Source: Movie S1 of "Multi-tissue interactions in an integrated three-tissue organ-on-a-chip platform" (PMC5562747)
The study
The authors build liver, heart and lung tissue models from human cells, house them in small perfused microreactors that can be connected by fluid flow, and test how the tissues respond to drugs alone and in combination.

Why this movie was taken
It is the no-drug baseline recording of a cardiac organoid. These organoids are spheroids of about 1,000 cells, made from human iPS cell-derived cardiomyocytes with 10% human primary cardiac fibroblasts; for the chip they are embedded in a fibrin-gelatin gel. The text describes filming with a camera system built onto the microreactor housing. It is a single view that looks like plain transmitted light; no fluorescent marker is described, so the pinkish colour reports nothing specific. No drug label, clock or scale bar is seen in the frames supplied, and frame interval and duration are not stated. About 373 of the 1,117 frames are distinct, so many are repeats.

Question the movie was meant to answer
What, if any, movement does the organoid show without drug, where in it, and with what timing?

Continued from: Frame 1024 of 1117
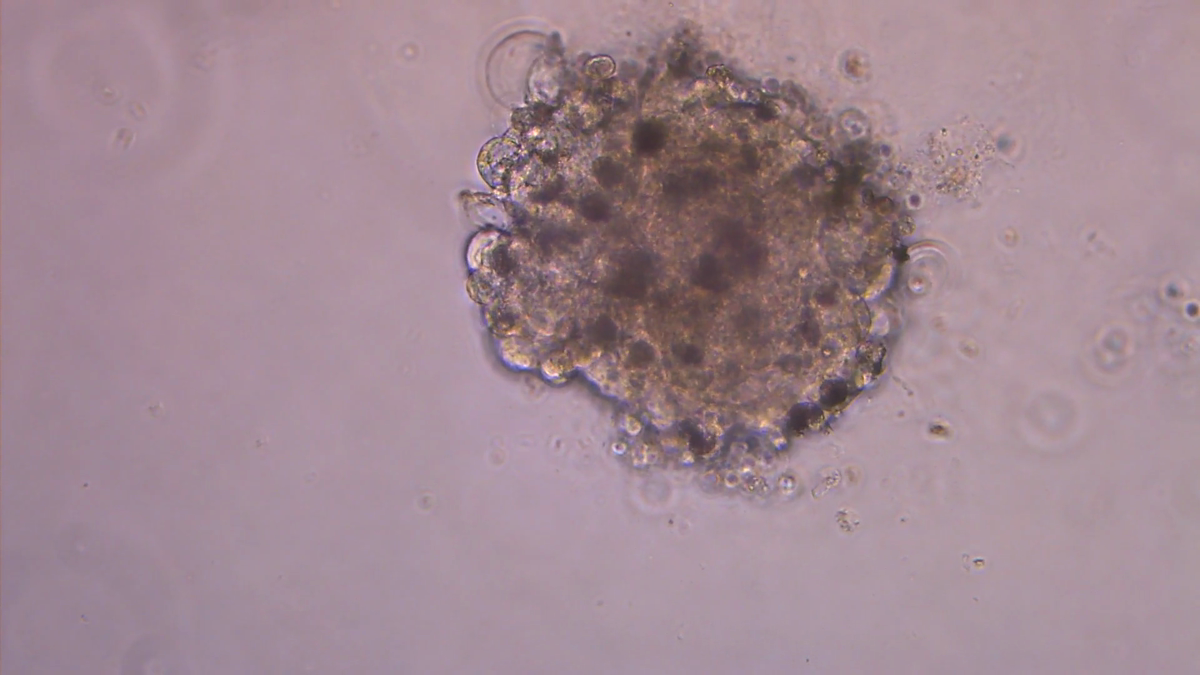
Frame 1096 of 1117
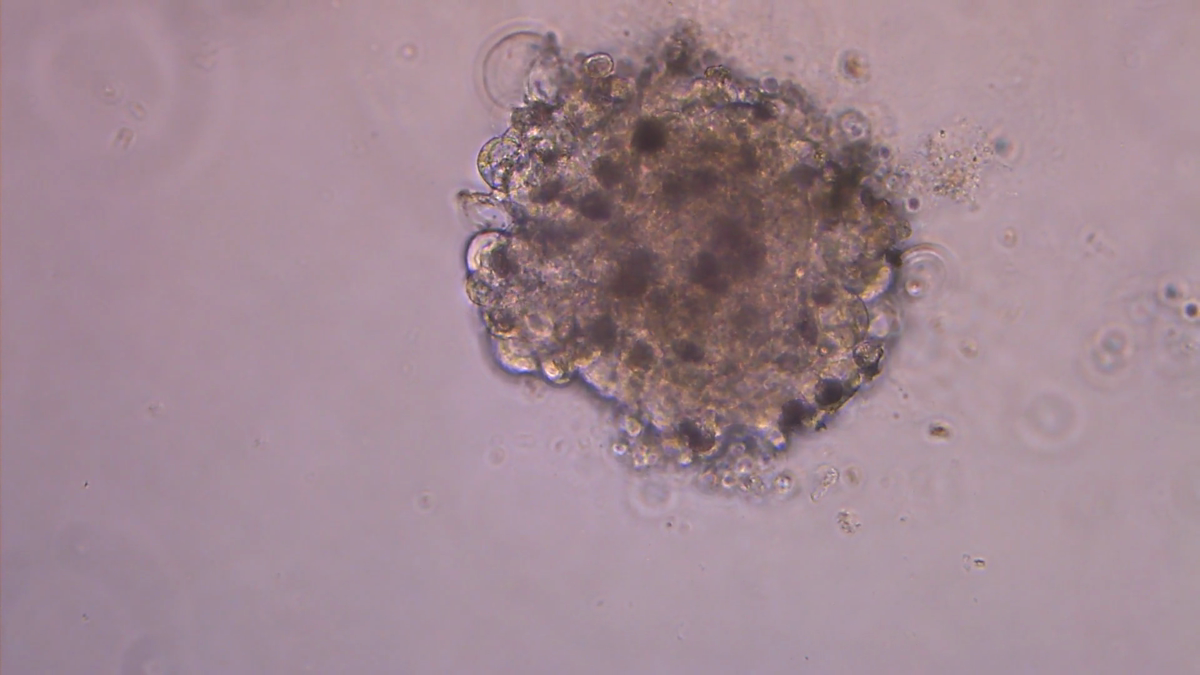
The organoid rests, then beats a fifteenth time on schedule. The cardiomyocytes opposite the large blebs have let the rim out to within about 0.2% of the organoid's width by frame 1036 and are fully relaxed through 1085. By 1096 they have pulled the rim in by about 2%, at or just past the peak. The curved cell boundary inside it is sharp again, and the edge's dense bodies are drawn in too.

The middle of the core barely shifts, while the largest bleb tips slightly outward, as it did at 643, and the blebbed margin farther round moves outward by about 1%. That side is probably being tilted or pushed by the distant pull rather than contracting strongly, although slight shortening of its own cells cannot be excluded.

Fourteen intervals now average about 75 frames, with no extra or missed beat. Without drug, one coupled region thus appears to pace itself steadily, with undiminished stroke and long rests that probably allow calcium clearance.

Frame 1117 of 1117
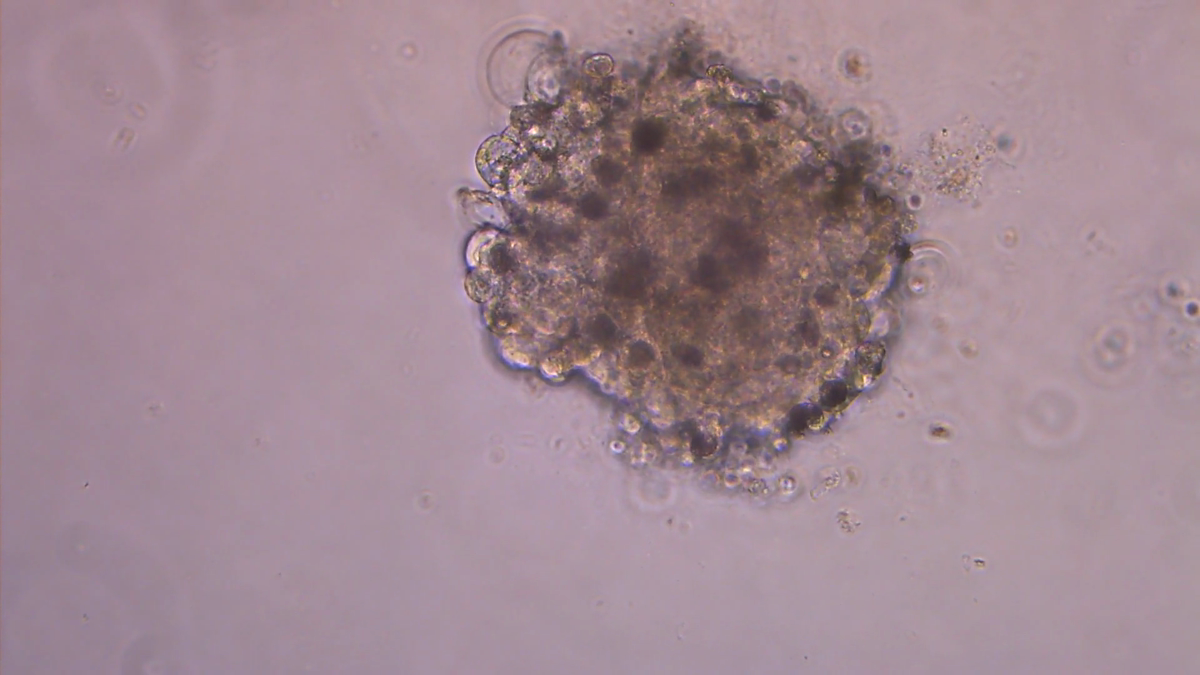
The organoid finishes its fifteenth beat and ends the recording almost at rest. The cardiomyocytes opposite the large blebs still hold the side rim in by about 1.7% of the organoid's width at frame 1099, with the curved cell boundary inside it sharp, so frame 1096 was close to peak shortening. About two-thirds of the pull is released by 1103. Some 0.4% remains at 1107 and 0.2% at 1117, the usual slow tail. Most cross-bridges therefore probably let go quickly once calcium falls, followed by lingering attachment or sluggish recoil of matrix and gel.

At 1099 the edge's dense bodies have moved further back along their stroke than the side rim. They also led at 859 and 935, so this edge is probably activated slightly earlier, carries less load or has a shorter twitch; transmitted light cannot decide which.

Without drug, this organoid shows fifteen beats of one dominant region, about 75 frames apart, each almost fully reversed before the next and without visible fatigue. A steady pacemaker within the tissue is likely, but its site and true rate remain unknown.

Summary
Human iPS cell-derived cardiomyocytes, with about one in ten cells a cardiac fibroblast, form a compact organoid that beats spontaneously. In other cardiomyocytes, depolarisation lets calcium in, stores release more, and myosin shortens the myofibrils until calcium is cleared. Here only the movement is visible. Fifteen times, peaking near frames 47, 121, 195, 267, 343, 417, 489, 565, 641, 715, 791, 865, 941, 1017 and 1095 (good to about two frames), the rim opposite the large blebs pulls in by about 2% of the organoid's width and re-lengthens. The stroke varies little from first beat to last. Most of the shortening takes about 6 frames; the return takes about 18, a fast release and then a slow tail, so the tissue contracts faster than it relaxes. It is close to rest for about half of each cycle, probably clearing calcium while pacemaker-like cells drift back to threshold. Inward motion fades toward the core. The blebbed side is not still: near the large blebs it moves by about 0.5% or less, but its margin farthest from the largest bleb is displaced outward by roughly 1% with each beat. Particles beside the active rim are dragged along while distant ones stay put, so the tissue probably tugs on its surrounding gel. Resting shape changes by only about 0.2% over the recording, with no build-up of resting tension or spread of blebbing.

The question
Without drug, the organoid makes repeated, reversible twitches that look like spontaneous beats, strongest at the rim opposite the large blebs and along the adjoining edge with the dense bodies. The movie answers this clearly for presence, place and relative rhythm: fifteen beats, about 75 frames apart with a spread of only one to two frames, and no extra or missed ones. Frames 333–382, 626–665 and 698–757 show rest, shortening and recovery. It answers only partly for timing: without a frame interval there is no beat rate or duration in seconds, and repeated frames blur the shape of each twitch. It cannot show calcium, voltage or the pacemaker site.

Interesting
First, one side dominates the inward movement while part of the opposite, blebbed margin bulges outward. The blebbed side may contain fewer healthy cardiomyocytes, more damaged cells or fibroblasts, or be held differently by the gel, and constant-volume tissue squeezed on one side could be pushed or tilted on the other. I am confident of the pattern, not its cause. Calcium imaging with troponin, vimentin and cell-death staining of the same organoid would separate these.

Second, regions do not move in step. On average over the fifteen beats, the dense bodies along the edge reach half their stroke about one frame before the side rim and relax one to two frames earlier, while cells near the large blebs lag by about three frames. In related cardiac organoids a beat can be seen to spread from one end to the other (PMC5618030), so activation may start near that edge. A lighter load there, or passive dragging of the lagging side, could give the same order. Confidence is good for the order and low for its cause. Fast voltage or calcium imaging would map it, and pacing from different sides should change it if conduction matters.

Third, the cycle lengthens slightly, averaging about 74 frames over the first seven intervals and 75–76 over the last seven. Pacemaker drift, medium change or cooling could do this; in other iPS-derived cardiomyocyte clusters, beating slows as temperature falls (PMC10643565). Uneven frame repetition could too. Confidence is moderate for frame counts and low for real time. Longer timestamped recordings at controlled temperature, with and without illumination, would test it.

